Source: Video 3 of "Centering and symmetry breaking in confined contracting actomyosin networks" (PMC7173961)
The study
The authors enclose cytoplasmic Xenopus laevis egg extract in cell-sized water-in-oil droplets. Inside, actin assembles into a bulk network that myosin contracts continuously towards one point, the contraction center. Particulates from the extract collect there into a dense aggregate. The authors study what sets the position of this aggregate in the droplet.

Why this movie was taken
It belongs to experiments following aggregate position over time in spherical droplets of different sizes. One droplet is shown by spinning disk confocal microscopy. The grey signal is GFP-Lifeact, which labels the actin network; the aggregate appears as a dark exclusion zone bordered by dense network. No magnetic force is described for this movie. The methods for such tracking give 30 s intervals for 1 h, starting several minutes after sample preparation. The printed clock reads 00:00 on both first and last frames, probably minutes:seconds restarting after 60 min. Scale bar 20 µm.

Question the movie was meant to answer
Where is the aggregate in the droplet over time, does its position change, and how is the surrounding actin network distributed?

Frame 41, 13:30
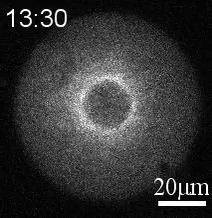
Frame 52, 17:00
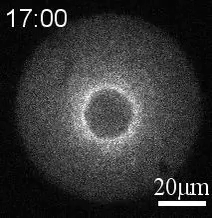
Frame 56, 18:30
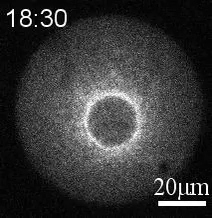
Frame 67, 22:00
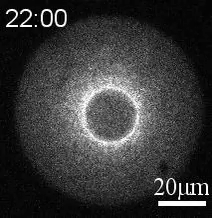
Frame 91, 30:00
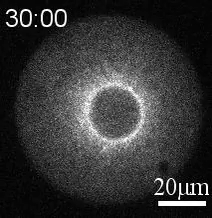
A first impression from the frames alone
All the larger excursions go into the same half of the droplet. Frames: the excursions of about 4 µm or more (around 10:30, 18:30, 32:00-35:00 and from 42:30) lie on one side of the middle, in a sector of roughly 90 degrees. Positions on the opposite side stay within about 2-3 µm. Unbiased fluctuation around a symmetric center should sample all directions. Inference: a lasting asymmetry, such as a stickier boundary region, uneven network assembly or a tilt in the effective centering landscape, may exist throughout and prepare the escape. Four correlated excursions are few.

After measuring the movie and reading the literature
One-sided wandering that chance can also give
In the one droplet filmed, the dense clump's few larger wanderings before it ran to the wall all went to one side, but an unbiased slow wander does this often enough that one short record cannot show a built-in bias.

The deciding tests, repetition over droplets and rotating the chamber, cannot be run here. What follows concerns one droplet.

The observation holds. After removing duplicated frames, I followed the dark aggregate against a circle fitted to the droplet at 121 time points. Up to 42 min, 2 of 2 or 3 of 3 excursions beyond 4 µm, depending on edge definition, lie in a 63-68 degree sector to the lower right; a further one leads straight into the escape and is not independent. The aggregate reaches only about 2 µm to the left and under 1 µm upward. Bright-field pictures of the same movie give similar offsets by eye, so drift and a shifted outline do not explain it.

Is this surprising? The aggregate wanders slowly, so 42 min gives it few independent positions. Using the paper's own diffusion and confinement rather than a fit to this track, an unbiased wander gives so large a mean offset in 27-32% of simulations. With three or more excursions it keeps them within 90 degrees in 47% and within one half in 90%. A trap fitted to the track agrees, and an off-centre rest point improves the fit no more than in 21-25% of unbiased tracks. The premise that unbiased motion should sample all directions fails for so short a record.

Against this reading: power is only 28% for the suggested offset. If confinement were at the tight end of the paper's range, the offset would be very unusual, under 0.1%. The observed spread matches the paper's mean, but a displaced trap could give the same spread. A bias is therefore neither shown nor excluded.

The cause is untested. The halo is brighter on the upper left, and more steeply than the far field, but far field and dark interior also slope that way, and relative halo strength is nearly even to 42 min. No bright patch marks the lower-right wall. From 30 to 42 min the aggregate sat near 326 degrees, while contact came near 260, so early direction foretells the exit only loosely.

The source paper already calls this motion a confined random walk and plots pre-breaking tracks of 17 droplets. Its escape mechanism is chance attachment to the wall, likelier when closer, so a chance excursion could itself favour that side. I found no directional test within a droplet; its angular analysis is vertical. Sakamoto and colleagues describe bridges pulling clusters along one radial line, a possible source of lasting bias not identified here. What remains is a modest question for the authors' existing tracks.

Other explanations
1. Rest point displaced by about 2 µm (sticky wall patch, uneven assembly, tilt): about 20%. FOR: mean offset near 300 deg; regression zero-crossings at x +1.1, y -1.6 µm; needed if the true confinement is tight. AGAINST: p 0.2-0.3 under the nulls. At 30-42 min the aggregate sat near 326 deg but wall contact came at 260-262 deg, about 65 deg away. No bright wall patch: the lower-right rim band is dimmer, about 45 against 55 grey levels on the left, though Lifeact at this resolution would not show every attachment.
2. Uneven network as the sole cause: about 5%. FOR: the halo is brighter at 130-150 deg from the start, even when the aggregate sat at 224 deg. AGAINST: the far field has a constant gradient of about 0.2%/µm at 155-163 deg, the dark interior has one too, and near/far ratios are almost equal in all directions to 42 min. Against my dismissal: the gradient near the ring (0.5-0.75%/µm) is steeper than the far-field one, so part of it may be real network.
3. Centre error or stage drift: under 3%. Edge fits and bright field agree; the droplet moves about 1.5 µm at 16-19 and 47-50 min, but this is subtracted.
4. Repeated transient attachments at varying wall sites: not separable here from the random walk.

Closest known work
Nearest: PMC7173961 (opened, source). Same: confined random walk before symmetry breaking, tracks plotted, transient wall attachment likelier when near. Left over as new: only the directional description of one droplet, which is not statistically distinguishable from that walk.
PMC7295813 (opened, passages). Same: extract droplets, bridges pull the cluster to the wall, with back-and-forth motion along one radial line. Differs: periodic waves, cylindrical droplets; no precursor-direction test in the passages read.
PMC13639344 (opened, passages): review of the same bridge mechanism.
PMC7054987 (abstract only): biased active diffusion centres objects in oocytes.

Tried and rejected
Halo dipole as cause: not usable, background gradient in a similar direction. Lag correlations of dipole with velocity (x 0.56 at zero lag and 0.53 at +1 min; y 0.22 and 0.43): positive, so they mean brighter side leads or accompanies motion toward it, which is the paper's centering, not a push to the lower right. Droplet shift driving the aggregate: zero-lag step correlations only 0.21-0.26. Offsets in Videos 1, 4, 5: centres unreliable. Dark-centroid tracker fails after wall contact. Vertical motion cannot be assessed from this movie.

